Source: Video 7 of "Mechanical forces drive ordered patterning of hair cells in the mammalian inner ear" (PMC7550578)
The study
The authors film explants of the embryonic mouse cochlea to learn how hair cells and supporting cells in the organ of Corti come to be arranged as they are, and compare the films with computer models of the tissue.

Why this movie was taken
It is a close view of a small field in the outer hair cell region, part of the basic description of how single cells behave in untreated tissue. The explant is from a transgenic ZO1-EGFP mouse. Green is the tight junction protein ZO1, which outlines each cell at the apical surface; nuclei and cell bodies are not labelled. The blue dot was added by the authors to mark one cell. There is no separate marker for cell type. Single panel, Airyscan confocal, maximum projection of a z-stack. The printed clock runs from 00:00 to 05:00 (h:m) over 21 frames, so about 15 min apart if evenly spaced. The scale bar is probably 5 µm, as in the matching figure. The embryonic age is not stated for this movie; explants in the study were E15.5, E17.5 or P0.

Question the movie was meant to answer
What happens over time to the position, the apical shape and the neighbours of the marked cell?

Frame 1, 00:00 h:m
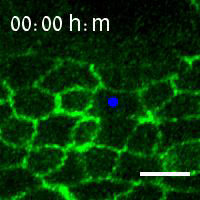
The organ of Corti is an epithelial sheet in which outer hair cells end up in rows, each separated from the next by supporting cells. Notch signalling between neighbours is known to bias which cells become hair cells, but lateral inhibition alone does not seem to make the regular mosaic; cells are also thought to move and rearrange (PMC5023662). They do this at the apical surface, where a belt of tight and adherens junctions, coupled to contractile actomyosin, holds the sheet together and carries tension. ZO1-EGFP reports that belt, so a lengthening, shrinking or vanishing junction shows which cells touch. The movie asks whether one cell keeps its place, apical area and neighbours over five hours.

The tissue is still only partly ordered at the start: compact, rounded apices, probably hair cells, sit among angular or elongated ones that are probably supporting cells, although shape is the only guide to identity. The marked cell has a broad, low, roughly four-sided apex between a small rounded cell and another rounded cell opposite. A faint junction closes its base, with a separate cell beneath, so the second, lower small cell flanks that cell and at most meets the marked cell at a corner. The rounded cell opposite also touches an outer cell farther along the row through a short contact of about 1.5 µm. ZO1 is unevenly distributed, densest at short contacts and vertices around the small cells, which may reflect crowded junctions or membrane tilted in the projection.

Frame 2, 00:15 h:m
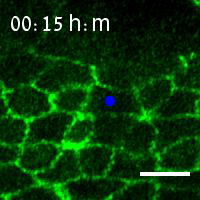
The sheet keeps its neighbour arrangement over this interval while apices deform. Most junctions move the same way by roughly half a micrometre, probably mainly explant or stage drift. The shift is somewhat larger on the side of the small rounded cells than across the marked cell, hinting at slight local strain.

The clearest shape change is in the lower small cell, whose apex goes from nearly round to skewed. ZO1 along its base becomes denser and more continuous. Junctional actomyosin tension could cause both, but so could membrane tilting in the projection.

The junction closing the marked cell's base becomes sharper, running from the small cells to the bright vertex opposite. The cell therefore has a compact four-sided apex, with a separate cell beneath it that the lower small cell flanks. Better focus is likelier than growth of the junction. A compact apex makes a supporting identity less certain. Its side neighbours are unchanged, and the rounded cell opposite keeps its short contact, still about 1.5 µm, with the farther outer cell.

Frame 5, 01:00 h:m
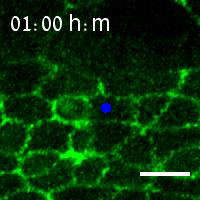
The rounded cell opposite the small cells is losing a neighbour, while the marked cell keeps its own. At 00:15 that rounded cell touched the outer cell farther along the row through a contact of about 1.5 µm. The contact shortens to roughly 1 µm by 00:30, and by 01:00 it has collapsed into a ZO1-rich spot where four cells meet. This is the first half of a T1 exchange. The cell's raised shoulder is lost with it, so it becomes wedge-shaped and its upper border lines up with those of the marked cell and the upper small cell. Contraction along the shrinking junction, or compression from cells above, could do this, though focus in that margin is poor.

The marked cell changes little and keeps its closed, four-sided apex. The cell beneath it now has an oblique border separating it from a rounded neighbour; this border emerged gradually and was probably too faint before, though apical expansion could contribute.

The upper small cell rounds up. The lower one's skew reversed, so that deformation was transient; its apex now looks slightly narrower, but its border facing the cell beneath the marked one is blurred. ZO1 remains dense at its base, suggesting a lasting junctional cluster rather than a brief contraction.

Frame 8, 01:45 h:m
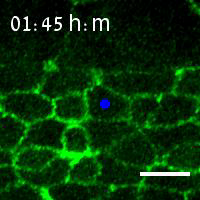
The marked cell keeps its neighbours but remodels its apex, from a flat four-sided shape to a peaked, roughly five-sided one. Its upper border first bows, then sharpens into a corner where it meets the junction separating the two cells above, deepening the apex there by about 1 µm. This steady rise suggests tension pulling on that three-cell vertex, or the marked cell expanding. It also shows that the level row edge I described earlier was only temporary.

On the marked cell's other side, the wedge-shaped cell probably completes its neighbour exchange. The four-way vertex at its upper corner holds until 01:15, then splits: the upper end of its oblique far border and the foot of the outer junction lie about 0.6 µm apart at 01:30 and 1.3 µm at 01:45. A continuous stretch of junction bridges them, the new contact between the next cell in the row and the outer cell above the marked one. The rest of the oblique border is fragmentary at 01:45, so the gap should be seen to last.

The upper small cell becomes more box-like, with a longer, clearer contact with the marked cell. The lower small cell abruptly shows a complete, domed outline at nearly unchanged width; better focus probably contributes.

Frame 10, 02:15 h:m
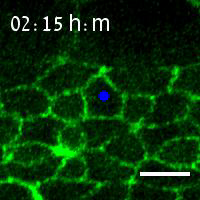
The marked cell is pushing or being drawn into the row above it and may be starting to swap neighbours. Its peak rises steadily, so the apex becomes a clear pentagon, about 0.9 µm deeper and slightly narrower, while its base barely moves. The junction separating the two cells above shortens to little more than a bright spot at the peak. This is the geometry expected just before a T1 exchange, in which one contact collapses and another forms at right angles. Actomyosin contraction along the shrinking junction probably contributes, but neighbours' pressure could too. No new contact is resolved yet.

On one side, the small neighbour's far border is continuous again, and its upper end stands about 1.6 µm from the foot of the outer junction, joined to it by an unbroken edge. That strengthens the vertex split: this neighbour has lost its contact with the farther outer cell, and the next cell in the row has gained one with the outer cell above.

The lower small cell keeps its width but blurs, and its basal ZO1 becomes one compact cluster. The cluster shifts about 0.6 µm toward that cell's far corner while the cell itself moves only with the shared drift, suggesting ZO1 redistributing along the junction rather than rows sliding past each other.

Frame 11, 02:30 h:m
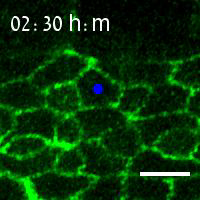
The marked cell stops advancing toward a neighbour exchange and instead skews. Beyond the shared drift, its peak shifts about half a micrometre toward the upper small cell, making one roof edge steep and the other long and sloping, while the apex is no deeper. Unequal pull from the two cells above, or pressure from beside it, could cause this. Those cells still meet at a short, ZO1-rich junction above the peak, which has not collapsed further and shows no new contact. The approach to a T1 has therefore stalled for now, and the side neighbours and the cell beneath remain in contact.

The small neighbour on the longer-roofed side again has an indistinct far border, probably fluctuating ZO1 or focus. Its upper corner is now about 2 µm from the foot of the outer junction, so the neighbour exchange on that side is holding while the marked cell's own has paused.

The dense cluster at the base of the lower small cell stays displaced toward that cell's far corner and becomes smaller, with no sign of returning along its base.

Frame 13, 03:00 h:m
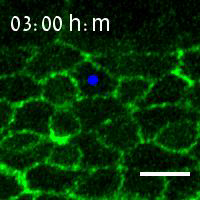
The upper small cell rounds up, and the marked cell's side wall yields to it. It turns from a box into a near circle within about 15 minutes and stays that way, bulging into the marked cell so that their shared junction becomes concave on the marked cell's side. The lower small cell, which flanks the cell beneath rather than the marked cell, also rounds, and its dense basal ZO1 condenses into a crescent along its curved base. Junctional tension around each small cell, or higher internal pressure, could cause this, although better focus probably sharpens the outlines. Differentiating hair cells are known to adopt rounder apices than supporting cells, so this modestly favours a softer, supporting identity for the marked cell.

The marked cell keeps its skewed peak and its neighbours. Its depth dips and then partly recovers, and the two cells above still meet at a short, ZO1-rich spot with no new contact, so the exchange remains stalled. The small neighbour on its opposite side again shows a continuous far border, so its gaps were fluctuating signal; its upper corner remains more than 2 µm from the outer junction it once met, so that exchange persists.

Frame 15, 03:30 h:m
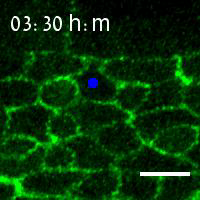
The marked cell appears to resume its stalled neighbour exchange and insert its tip between the two cells above. Their short shared junction, a compact ZO1-rich spot at 03:00, spreads sideways along the row by 03:15. By 03:30 it has resolved into two vertices about 2 µm apart, bridged by a thin, faint junction. The marked cell's walls no longer close to a peak but leave a narrow neck reaching that bridge. This is the expected T1 geometry: two cells lose contact, and the marked cell gains an edge facing the next territory outward. The earlier stall was therefore a pause. Junctional contraction followed by new-edge growth probably drives it, though tissue pull could contribute. The new edge must persist to rule out a focus effect.

The side neighbours and the cell beneath remain in contact, so the cell gains a neighbour without losing one. Beside it, the new edge left by the opposite small neighbour's exchange has grown to about 3 µm, and the ZO1-rich vertex at that neighbour's base is drawn out to about 1 µm. The lower small cell's ZO1 crescent shrinks to a compact spot at a multicellular vertex, so the crescent was transient.

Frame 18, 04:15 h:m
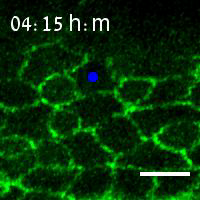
The neighbour exchange appears to hold: the marked cell keeps its tip between the two former neighbours above and widens it from a narrow neck into a broad front. The two vertices remain about 2 to 3 µm apart for 45 minutes, and the neck between the walls roughly doubles, mostly by 03:45, making the apex more box-like. This favours a completed T1, with the new edge holding its length, over a focus effect. The edge's ZO1 is faint at 03:45 and no longer resolved at 04:15. Because other outer-margin junctions fade too, poor focus is likelier than an open seal.

The marked cell's base rises slightly beyond the shared drift while the cell beneath deepens, so the cell may be shifting outward as well as spreading. Both small side neighbours still touch it. The one opposite the upper small cell now has a closed outline tapering to the ZO1-rich multicellular vertex, supporting my view that its gaps were signal loss. The outer cell above the upper small cell suddenly domes outward, which needs confirmation.

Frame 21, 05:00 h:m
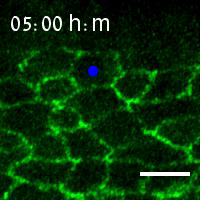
The marked cell keeps the place it gained by the neighbour exchange and builds out its new front. The two vertices of that edge separate at each time point, from about 2 to nearly 4 µm, so the apex becomes box-like. Faint ZO1 is visible along parts of the front again, supporting a T1 and a sealed edge with weak signal. Its base now moves only with the shared drift and its depth barely changes, so it is spreading sideways rather than still moving outward. New-junction growth or sideways tissue pull could drive this.

The outer cell above the upper small cell flattens again by 04:45, so its doming was transient or focal. At the base of the opposite small neighbour, the ZO1-rich multicellular vertex is again drawn out into a junction of about 1 µm, as it was at 03:30 to 03:45. It had closed to a compact spot in between, so this looks like a fluctuating short contact rather than a new rearrangement.

Over five hours, then, the marked cell probably intercalated between two neighbours while its two flanking small cells and the cell beneath stayed in contact. Its identity remains unproven.

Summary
The organ of Corti orders its cells by remodelling apical junctions: some contacts shorten and others lengthen while the epithelium stays connected, and ZO1-EGFP shows which cells touch. At 00:00 to 01:00 the marked cell sits level between two small, compact cells, its flat apex beneath the junction joining two outer cells. Meanwhile the flanking cell opposite the upper small cell loses a 1.5 µm contact with a farther outer cell: it collapses to a four-way vertex by 01:00 and reopens as a different contact from 01:30, a first T1 exchange. From 01:45 to 02:15 the marked cell's apex rises into a peak as the junction above shortens. The process stalls and skews at 02:30 to 03:00, while nearby small cells round up. At about 03:15 to 03:30 the junction gives way to two separate vertices, and the marked cell's tip enters between the former neighbours, as in a second T1. By 05:00 its narrow neck has widened into a front nearly 4 µm long. Actomyosin contraction, then new-junction growth, probably drives this, but neither myosin nor force was measured; pressure, pull or differences in adhesion, such as the nectins that pattern hair and supporting cells (PMC5023662), could contribute.

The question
The movie answers this partly: shape change is clear, neighbour exchange probable. In position, the marked cell's centre moves from level with those of its two flanking small cells (01:00) to about 1.7 µm outward of them (05:00), beyond shared drift. Its apex changes from flat and four-sided (01:00) to a peaked pentagon (02:30), then a narrow-necked shape (03:30) and a broad box (05:00), while its area stays near 12 to 15 µm². It keeps both flanking cells and the cell beneath, separates the two outer cells, and gains an outward-facing edge (03:30 to 05:00). That edge is faint and its far neighbour unresolved. Cell type and the cochlear direction of movement remain unproven.

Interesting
First, the exchange pauses near 02:30 to 03:00, then resumes. Tension might pulse, or the short junction might resist collapse. The pause is fairly clear, its cause unknown; myosin imaging and laser cutting of that junction would test it.

Second, the marked cell's exchange is not isolated. A T1 beside it comes first, its new edge growing to about 3 µm by 03:30, and the cell beneath follows the marked cell outward by about 1 µm. Intercalation may therefore be a linked movement of several cells. That the events are neighbours in time and space is visible; that one causes another is a guess. Track whole neighbourhoods and inhibit myosin.

Third, the upper small cell swells from about 7 to 10 µm² and rounds by 03:15, bulging into the marked cell just as the exchange resumes, then shrinks and flattens by 05:00. It may be a hair cell squeezing a softer supporting cell outward. In other explants, blocking myosin light chain kinase made outer hair cell apices smaller and less circular (PMC12419656). Shape is visible but changed by focus; identity is a guess. An Atoh1 reporter, with ablation of one flanking cell, would test both.

